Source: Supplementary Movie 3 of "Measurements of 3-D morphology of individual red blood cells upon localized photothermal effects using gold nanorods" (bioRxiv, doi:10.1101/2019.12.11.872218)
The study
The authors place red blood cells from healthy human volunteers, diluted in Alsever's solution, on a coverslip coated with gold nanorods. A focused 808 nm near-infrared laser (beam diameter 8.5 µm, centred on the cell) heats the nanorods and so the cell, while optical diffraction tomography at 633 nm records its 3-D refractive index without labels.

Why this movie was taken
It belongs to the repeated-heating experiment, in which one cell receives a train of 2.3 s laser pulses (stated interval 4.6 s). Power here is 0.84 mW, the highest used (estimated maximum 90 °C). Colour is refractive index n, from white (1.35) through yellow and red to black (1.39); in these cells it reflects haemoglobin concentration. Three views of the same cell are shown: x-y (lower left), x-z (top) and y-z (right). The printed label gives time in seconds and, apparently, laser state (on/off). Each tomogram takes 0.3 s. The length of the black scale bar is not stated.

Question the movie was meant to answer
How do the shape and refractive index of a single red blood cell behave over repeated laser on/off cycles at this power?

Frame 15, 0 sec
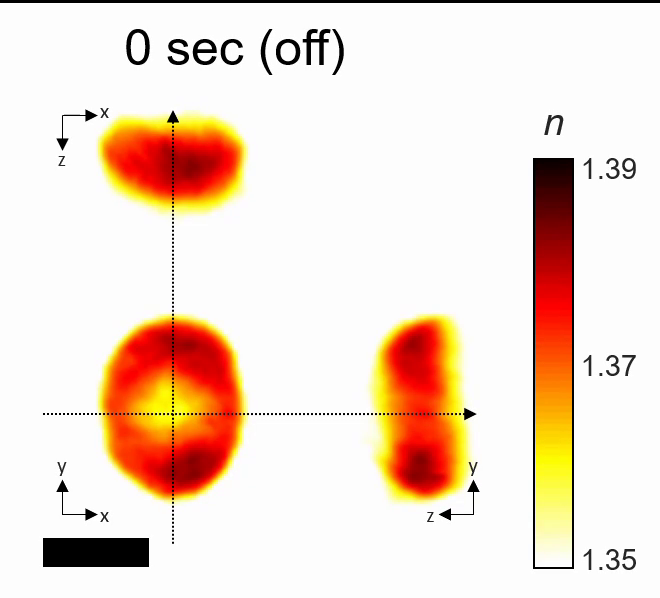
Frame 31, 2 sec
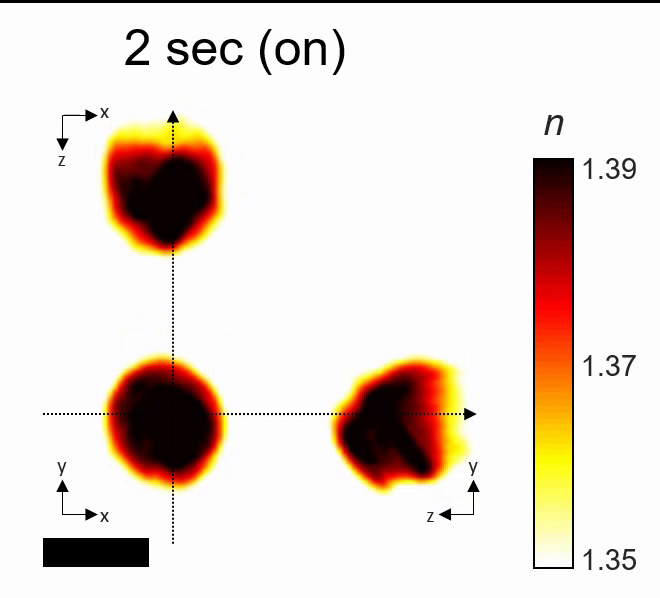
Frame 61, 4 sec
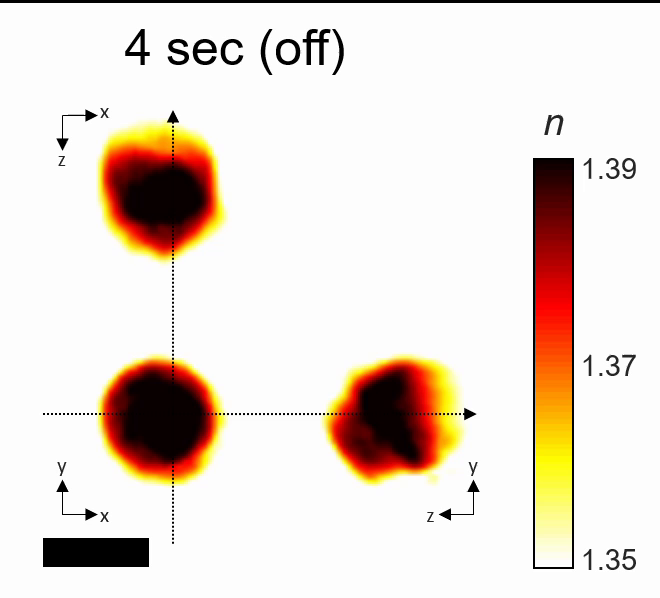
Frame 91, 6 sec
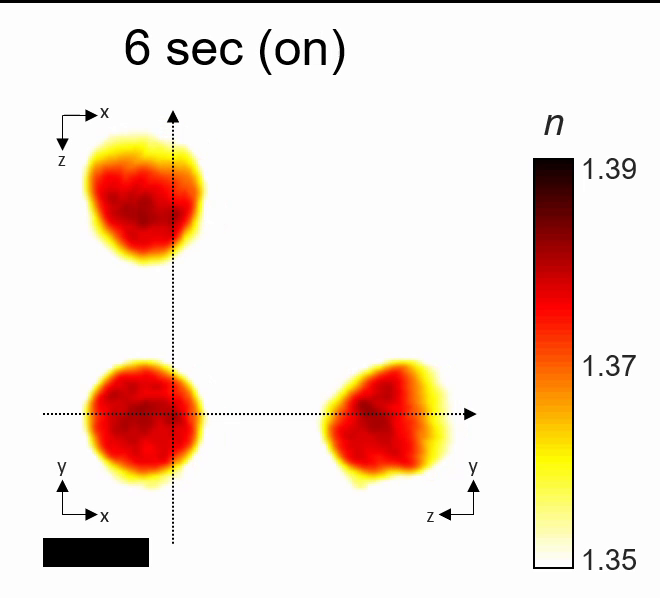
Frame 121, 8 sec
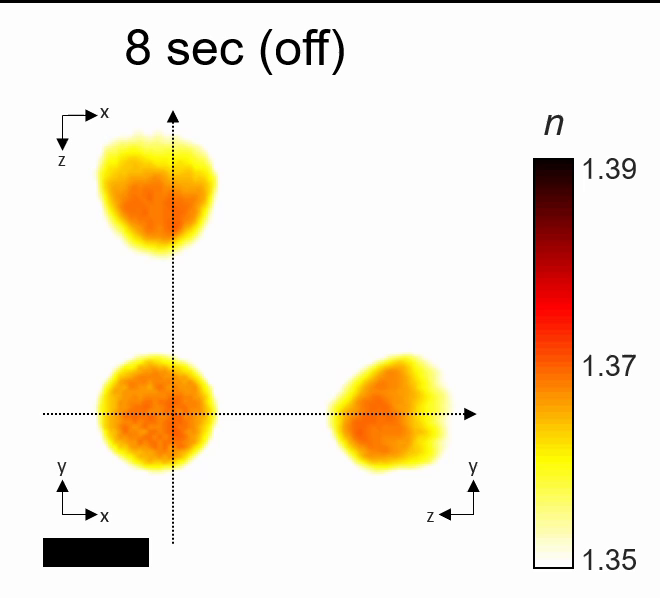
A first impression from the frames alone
The leak may have begun with the first pulse, hidden by display saturation. Seen: at 2 and 4 sec the core is at or beyond the 1.39 ceiling, so its true value is unreadable; the saturated area is already smaller at 4 sec with the laser off. Inference: extrapolating the later decay backwards (medium assumed near 1.34) gives roughly 1.39 at 4 sec and about 1.40 to 1.41 at 2 sec, which is compatible with both frames. My notes placed membrane failure after the first pulse, probably in the second, but the data allow one pulse to have caused both the rounding and the permeabilisation. That would make the later pulses largely irrelevant and change the meaning of the repeated-heating experiment.

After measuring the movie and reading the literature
When a heated red cell starts leaking
One red blood cell heated to an estimated 90 °C rounds up in the first laser pulse and then loses its haemoglobin over about ten seconds; most of the loss appears to come after the 4-second image, but the colour scale is clipped at 2 and 4 seconds, so this movie cannot tell whether the first pulse alone or the second pulse opened the cell.

The two tests that would settle this, unclipped tomograms at 2 and 4 s and a cell given one pulse only, are not available, and one of my own checks came out against a firm answer.

The cell goes into the first pulse as a disc and is a rounded body with a core beyond the colour scale at 2 and 4 s. The clipped area is smaller at 4 s and gone at 6 s. The first reader's back-extrapolation is right: about 1.39 at 4 s and 1.41 at 2 s. A clipped core, however, fits almost any history.

I therefore estimated total haemoglobin from the two vertical sections, counting clipped voxels as 1.39. The mass is at least 1.10 of its start at 4 s, then 0.81, 0.60, 0.35 and 0.19, while two non-bursting cells stay within about 4%. The drop of at least 26% between 4 and 6 s compares two similar shapes and is the firmest part. But the estimate also gains at least 19% at 2 s, which no cell can do. Synthetic discs and spheres show that section geometry and blur do not create that gain; reconstruction error may, but was not simulated. So an early leak at full rate, needing about 1.5 times the starting mass at 2 s, is disfavoured and not excluded. The clipped mass also falls 7% from 2 to 4 s, unlike the controls, which speaks for a small early loss.

The paper's figures favour retention through pulse 1. All plotted cells at 0.84 mW keep about 93-99% of their mass at the first exposure, including later bursters. Of about 7 bursting cells among 33, 6 collapse between an off sample and the next on sample, at pulses 2, 3 or 4, and none has collapsed by 5 s. Six of seven is suggestive, not decisive; traces were read by eye, thresholded volume lags mass loss, and the movie's cell matches no trace. Several traces keep falling in the first off period, which suits delayed lysis after one pulse.

For this one cell, then, bulk loss after the 4 s image is likely (80%); its trigger is open, with pulse 2 ahead (45%) of delayed damage from pulse 1 (35%). Rounding followed by delayed emptying is already known in electroporated red cells (PMC10097772). Mass at pulse 1 and burst times are already plotted in the source, so little is new beyond the untested single-pulse question.

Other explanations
1) Leak at the later rate from 2 s on, hidden by clipping (strong form of the reader's idea). For: back-extrapolation is consistent with a clipped core. Against: it needs about 1.5 times the starting mass at 2 s, where a clipped rounded cell should read about 1.28-1.31 against 0.90-0.92 for a disc at central section, i.e. about 1.4; observed >=1.19. M1/M0 is 0.93 or more in all plotted cells. Not excluded, because 19% of the apparent gain is itself unexplained. About 12%.
2) Pulse 1 does the lethal damage and leakage starts slowly in the first off period, later pulses adding little. For: 7% fall in clipped mass from 2 to 4 s; no clear pulse dependence afterwards; several Fig. 4c traces go on falling from 3 to 5 s while most recover, and the early bursters leave from the low end at 5 s (overlapping traces, identities not established, not counted). Against: some cells survive two or three pulses and burst at a later one. About 35%.
3) The shrinking clipped area is a small change in shape, water or section position. For: contours move inward 1-3 px at every level. Compatible with all of the above.
4) Index change is thermal optics. Against: on/off swings in the controls are at most about 4% of mass and the decline runs through both on and off frames. Under 5%.

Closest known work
Source preprint (opened): same experiment; mass retained at the first exposure and burst times plotted; leak onset not treated.
PMC10097772 (opened at passages) is the nearest other paper: electroporated red cells shrink, then swell to a sphere, and after a lag lose haemoglobin within about 1-1.5 s. Same: insult, rounding, delayed emptying. Differs: electrical trigger, osmotic swelling, no pulsed heating; emptying here takes about 8-10 s.
PMC5737108 (not opened, abstract only): positively charged gold nanorods cause haemolysis without light.
Left as new: only the untested question of whether a single heat pulse commits a cell to delayed lysis. Nothing closer found in ten searches, openly licensed titles and abstracts only.

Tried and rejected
My first reading, that the mass budget rules the early leak out, is withdrawn: I blamed the impossible 19% gain on section geometry, and synthetic cells show that geometry and blur do not produce it. Core back-extrapolation alone does not discriminate. Leak rates in on and off intervals: too few, each probably mixing both states. Adding 0.005-0.04 to clipped voxels gives 1.21-1.38 of start at 2 s. Onset from mass budget, 4.65 s (3.6-5.65 s for M6/M0 0.70-0.95), inherits the same bias. Matching the cell to a Fig. 4c trace failed. One script failed and was replaced.

